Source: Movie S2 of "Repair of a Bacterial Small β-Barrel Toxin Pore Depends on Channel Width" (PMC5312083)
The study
The authors compare how cultured cells respond to two related small β-barrel pore-forming toxins, phobalysin (PhlyP) of Photobacterium damselae and Vibrio cholerae cytolysin. They measure ion changes, dye entry and whether the plasma membrane is repaired.

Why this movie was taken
It is the blebbistatin counterpart of a movie of cells given PhlyP without the drug. HaCaT cells (human keratinocytes) were preincubated for 30 min with 50 µM blebbistatin, an inhibitor of non-muscle myosin II, and loaded with Fluo-8 AM, a calcium-sensitive dye (green, brighter when intracellular calcium rises). Single-panel fluorescence video microscopy on a stage heated to 37°C. The first frame is before toxin; later frames were taken every 5 s after injection of PhlyP (bacterial extracellular products, 60 µg/ml total protein, about 1 µg/ml PhlyP). 37 frames, no printed clock. A white scale bar is drawn but its length is not given.

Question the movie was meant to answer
In cells pretreated with blebbistatin, what happens to the Fluo-8 signal and to the shape and outline of the cells after PhlyP is added?

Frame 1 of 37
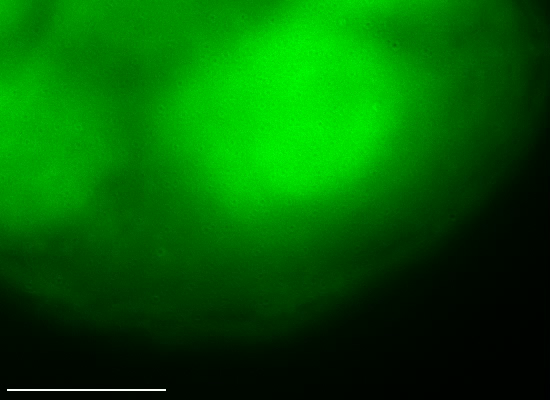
These HaCaT keratinocytes form the edge of an epithelial island, and they hold cytosolic calcium near 100 nM (known from other cells) against roughly millimolar calcium outside by means of an intact plasma membrane, Ca²⁺ pumps and exchangers. PhlyP monomers should assemble on that membrane into small β-barrel pores that let ions run down their gradients. Calcium entering this way can activate myosin light-chain kinase through calmodulin, so non-muscle myosin II would pull on the cortical actin and could retract or bleb the cell. Blebbistatin blocks myosin's force-producing step but not the pore itself, so the experiment can separate calcium entry from the contraction that may follow it.

No toxin is present yet, so this is the drug-treated baseline. The cells lie spread and joined, with a broad, dim margin facing the cell-free space. Defocus smooths that margin and could hide small blebs, so its even curve does not show that cortical tension is low. The brighter, rounded areas are probably thicker cell bodies around the nuclei, and the dim rim a thin lamella. Fluo-8 is a single-wavelength dye, so these differences also reflect thickness, dye loading and out-of-focus light; they do not show that the bright cell already has high calcium.

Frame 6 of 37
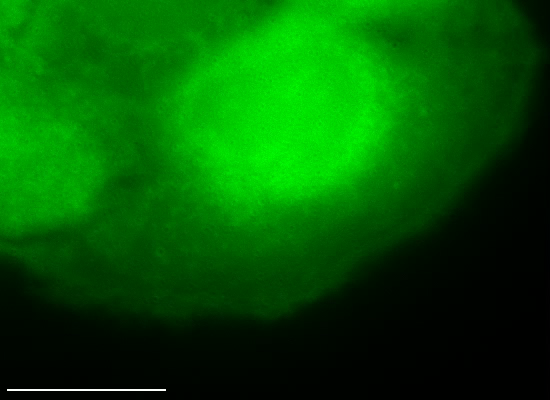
The cells have not clearly responded in roughly the first 25 s after PhlyP. Once the plane refocuses between frames 2 and 3, Fluo-8 varies by no more than about 3% in either bright cell body, so there is no evidence of large calcium entry. That is slow for this toxin: in HaCaT cells without blebbistatin Fluo-8 starts to climb steeply about 12 s after PhlyP [PMC6669599], and in the companion movie without the drug it gained about 30% within 25 s. Slow toxin delivery or assembly, a less active preparation, or a small leak that pumps and exchangers offset could each explain the silence. A dye already close to its ceiling could also hide a rise.

The outer margin has not retracted: its apparent inward step comes with the refocus, and it then holds steady through frame 6, so frame 3 is the better shape reference. There the cytoplasm is mottled, probably from organelles and dye trapped in them, and a probable nucleus lies within the bright cell body. No bleb or widening gap between neighbours appears from frame 3 onward.

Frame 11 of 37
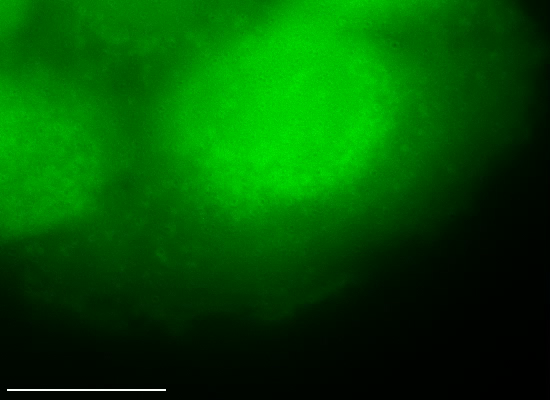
The cells still show no calcium rise about 45 to 50 s after PhlyP. Fluo-8 falls gradually by about 8% in the brightest cell over these 25 s instead of climbing, and no wave or flash crosses into its neighbours. Either few pores conduct yet, or pumps and exchangers are keeping up with a small leak; the movie cannot separate these. The fading does not show falling calcium, since defocus and bleaching would both dim a single-wavelength dye. Loss of dye through PhlyP pores is unlikely, because cells perforated by this toxin retain Fluo-8 in other work [PMC6669599].

The cells also hold their spread shape. The lamella softens progressively while small puncta sharpen over the cell bodies, which fits the focal plane drifting, probably upward, away from the thin rim. What can still be traced of the outer margin lies where it did, so it has not clearly retracted, and no distinct bleb or gap between neighbours appears. Because calcium has not visibly risen, this stability cannot yet be credited to blebbistatin.

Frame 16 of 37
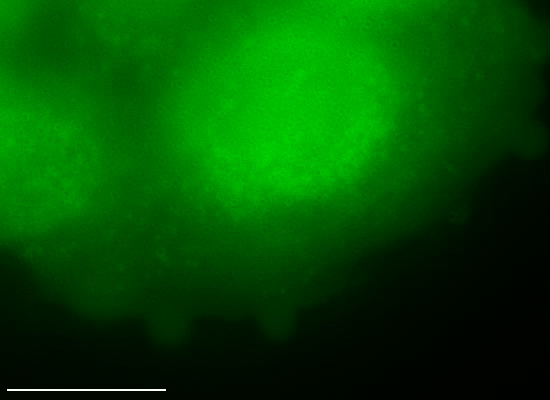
The cells now bleb from their free margin, the first clear change after PhlyP, from about 55 s. Three rounded bulges push out along one stretch of margin, and others appear around its side almost at once. The first, nearest the dimmer neighbouring cell body, spreads into a wide lobe; the second and third stay narrow, and the second has nearly reached full length by 65 to 70 s. The thin lamella flanking the first lobe appears to draw in as it grows, so the margin probably both protrudes and withdraws, though defocus blurs this corner.

Dim Fluo-8 fills the bulges, so they contain cytosol and have not visibly burst. A likely cause is ion and water entry through pores, raising internal pressure where membrane-cortex attachment is weak; their rapid, rounded growth fits pressure-driven blebs better than actin-driven lobes. Myosin contraction normally helps drive blebs, so either it is not needed here or some remains, since blue excitation degrades blebbistatin [PMC4886532]. The second bleb stops advancing early while the third continues, so local pressure or attachment probably differs.

The brightest cell body keeps dimming, with no calcium surge visible before blebbing. A small rise could be masked by bleaching or dilution.

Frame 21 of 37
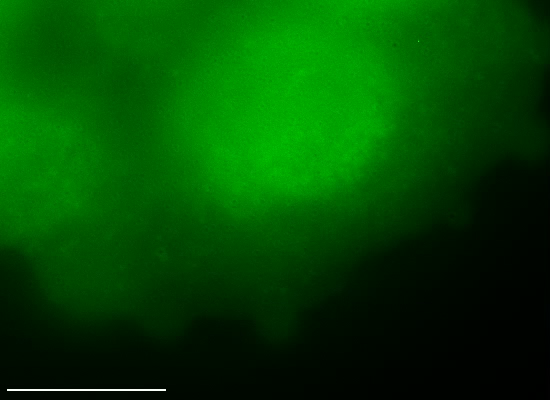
The blebs diverge from roughly 75 to 100 s: one lobe fills and the third bleb holds and broadens, while the second bleb passes its peak and begins to shrink. The wide first lobe gains about a fifth in Fluo-8 while its outer edge barely advances, so cytosol is probably thickening it rather than pushing it outward. The third bleb creeps slightly farther out and the side blebs grow a little. Over the last 15 s or so the second bleb dims faster than the cell bodies and becomes a shoulder on the lobe. It may be merging with the lobe, losing pressure to it, or being drawn in. In many cells an actin-myosin cortex pulls blebs back over 1 to 2 min [PMC4632591], so residual myosin activity is possible.

The persistence of the other blebs does not by itself show blocked myosin II, because blebs in the companion movie without the drug also remain for more than a minute.

The cell bodies neither round up nor pull apart, and Fluo-8 dims in both brighter cells without a flash. The signal stays inside the bulges, arguing against gross rupture, but bleaching or dilution could hide a modest calcium rise.

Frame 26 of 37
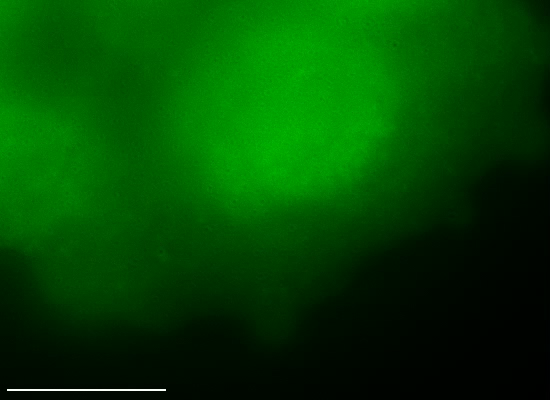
The second bleb continues to shrink from roughly 100 to 125 s, while the third keeps its reach. The second tip draws back by about a third of its earlier length and blends into the side of the first lobe; blur alone is a poor explanation, because the neighbouring third bleb keeps its length and broadens slightly under the same focus. Merging with the lobe, pressure equalizing between them, or pull from a re-formed cortex could each flatten it, and actin is unlabelled, so these cannot be separated. If a cortex is pulling, blebbistatin has not removed all contractile force.

The first lobe holds its brightness while the cell bodies fade, and the blebs on the side margin keep their outward reach, so the cells have largely stopped protruding. Growth probably slows as pressure falls or as membrane tension and new cortex resist it.

The cell bodies stay spread and joined. Fluo-8 fades only slightly, with no flash or wave, and remains inside the bulges, so a large, sustained calcium rise and gross lysis remain unlikely. The outlines show local protrusion, not whole-cell volume, so water entry is still a guess.

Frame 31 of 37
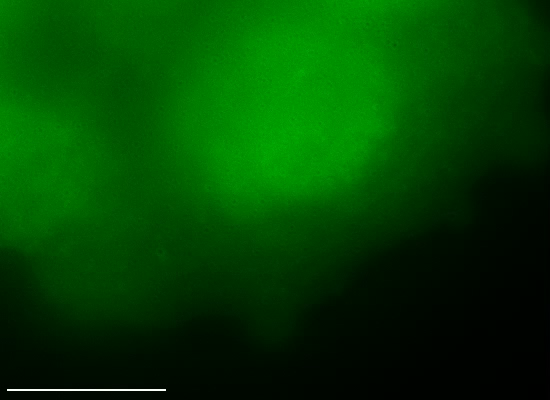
The surviving blebs reach a near-standstill from about 125 to 150 s, while the second bleb flattens into the flank of the first lobe and is barely recognizable. The third bleb keeps its reach, and the first lobe and the side blebs hold their outlines within the blur. The forces pushing the membrane out and those resisting it are probably close to balance. An actin cortex may have re-formed beneath the blebs, but actin is unlabelled here. Without active myosin II such a cortex could stiffen a bleb yet not pull it in, which would suit the third bleb; the loss of the second shows that margin shape can still reverse locally. Standing blebs are also seen without the drug in the companion movie, so they are not a signature of blebbistatin.

The cell bodies remain spread and joined, and Fluo-8 fades slightly in both without a flash or wave. Blebbistatin is itself fluorescent and degrades under blue light [PMC4886532], so it could add to this fading signal and hide a modest calcium rise. The cytosolic signal inside the bulges still argues against gross lysis, but it cannot show whether PhlyP pores have been repaired.

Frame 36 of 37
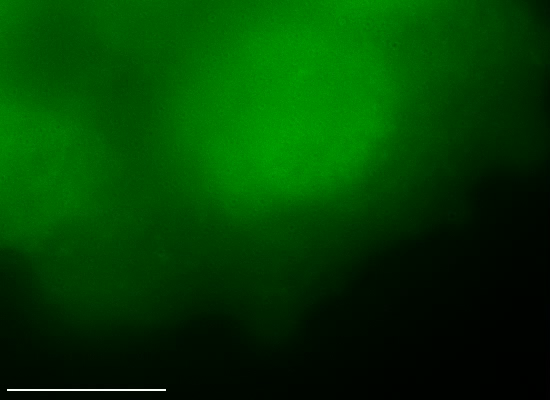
The cells do not visibly enter a new phase from about 150 to 175 s. The first lobe, the third bleb and the side blebs keep their positions, and the third tip fades slightly without a clear inward step; the second bleb does not return. The cell bodies stay spread and joined, so nearly three minutes of PhlyP has produced no obvious collective retraction. That fits low myosin II tension, but it could also mean that too little calcium entered to trigger contraction.

Fluo-8 dims a little further everywhere, with no flash or wave, so the movie gives no visible calcium signal to link the pores to the shape change. A small or brief rise could still be hidden by bleaching or defocus.

The protrusions are most probably blebs: they rose as smooth, rounded, dye-filled bulges within 5 to 15 s, and PhlyP also triggers blebbing in HaCaT cells without the drug [PMC6669599]. Slower actin-driven lobes, which blebbistatin can favour, are less likely but would need an actin or membrane marker and a drug-only control to exclude.

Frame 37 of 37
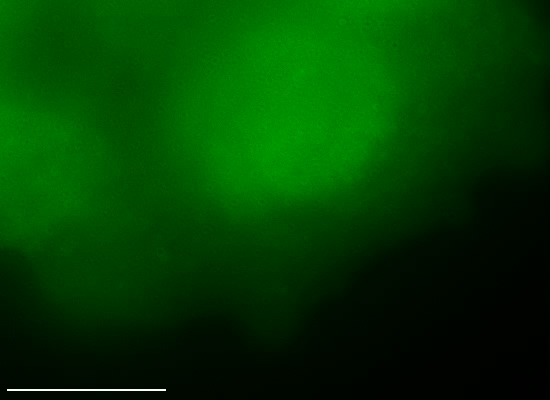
The cells end the movie, about 180 s after PhlyP, without any new response in this last 5 s step. The first lobe, the third bleb and the side blebs keep their places, the brightest cell body stays spread against its neighbours, and the faint further drop in Fluo-8 continues the slow decline.

Over the whole movie, these blebbistatin-treated cells pushed out rounded blebs at the free margin from about 55 s and enlarged most of them for under a minute. One bleb then shrank into its neighbour from roughly 85 to 150 s, while the others stood, without collective retraction or visible rupture. Standing blebs do not prove that myosin II was blocked, because they also persist in the companion movie without the drug. The Fluo-8 signal showed no sustained rise, falling by about 38% in the brightest body; bleaching and defocus leave a modest or brief rise possible. Weak calcium entry could explain the absence of collective retraction as well as the drug could, and pore activity and membrane repair are not measured here.

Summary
PhlyP should form small pores that let ions run down their gradients. Calcium entering could activate myosin II, which blebbistatin prevents from pulling on cortical actin. These keratinocytes began as a spread epithelial edge. For about 50 s after toxin they showed no clear response, although without the drug Fluo-8 in HaCaT cells starts to climb about 12 s after PhlyP [PMC6669599]. From about 55 s they pushed rounded, Fluo-8-containing blebs from the free margin, most of which enlarged until about 100 s. One bleb shrank into a neighbouring lobe from roughly 85 to 150 s; the others stood to the end, and the cell bodies neither rounded up nor separated. Fluo-8 declined in the bright cell bodies without a sustained rise, flash or wave. Pressure probably pushed the membrane out where the cortex was weak; actin-driven protrusion is less likely. Pore activity, cell volume, contraction and repair were not measured.

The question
The movie answers partly. The cells showed no sustained, cell-wide Fluo-8 rise: the brightest body stays within about 3% from frame 3 to 6 and then fades to about 62% by frame 37. In the companion movie without the drug, Fluo-8 gained about 30% within 25 s, so a rise of that size would be hard to miss in the dimmer cell body here. Bleaching, focus drift, blebbistatin fluorescence or a nearly saturated dye could still hide a smaller or brief rise. The outline answer is clearer: blebs appear in frames 12 to 13, one wide lobe, a third bleb and side blebs persist to frame 37, and the cells stay joined without collective retraction or visible rupture. Without the drug, blebs appeared earlier, at about 20 to 25 s, and grew larger, but they also stood for more than a minute. Standing blebs are therefore not a drug effect in themselves. The later, smaller blebs and missing Fluo-8 rise could be, but each movie shows one field, the toxin preparations and doses differ (purified, 100 ng/ml, without the drug; crude, about 1 µg/ml PhlyP, here), and there is no drug-only control.

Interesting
First, one bleb receded despite blebbistatin: the second bleb's tip lost more than half of its reach between frames 18 and 31, while the third bleb held under the same focus. Merging with the adjacent lobe, pressure equalizing, or residual myosin activity after blue-light damage to the drug [PMC4886532] could explain it. Confidence is high in the shrinkage, low in its cause. Test with membrane, actin and myosin light-chain markers and photostable para-nitroblebbistatin.

Second, the first lobe gained about half in Fluo-8 between frames 11 and 20 while its outer edge stayed nearly still and the brightest body dimmed, and the thin lamella on its flank appeared to draw in. Cytosol probably flowed in and thickened the lobe, but local calcium entry is possible. Confidence is high in the brightening, low to moderate in the flank's withdrawal. Test with a ratiometric calcium indicator, a volume dye and a paxillin marker.

Third, blebs appeared without a visible preceding calcium rise, whereas in the companion movie Fluo-8 rose before blebs formed. Other ion or water fluxes may suffice, or the calcium signal was masked. Confidence is low. Test with calcium-free medium, osmotic protection, a pore-dead PhlyP mutant and matched toxin with and without the drug.

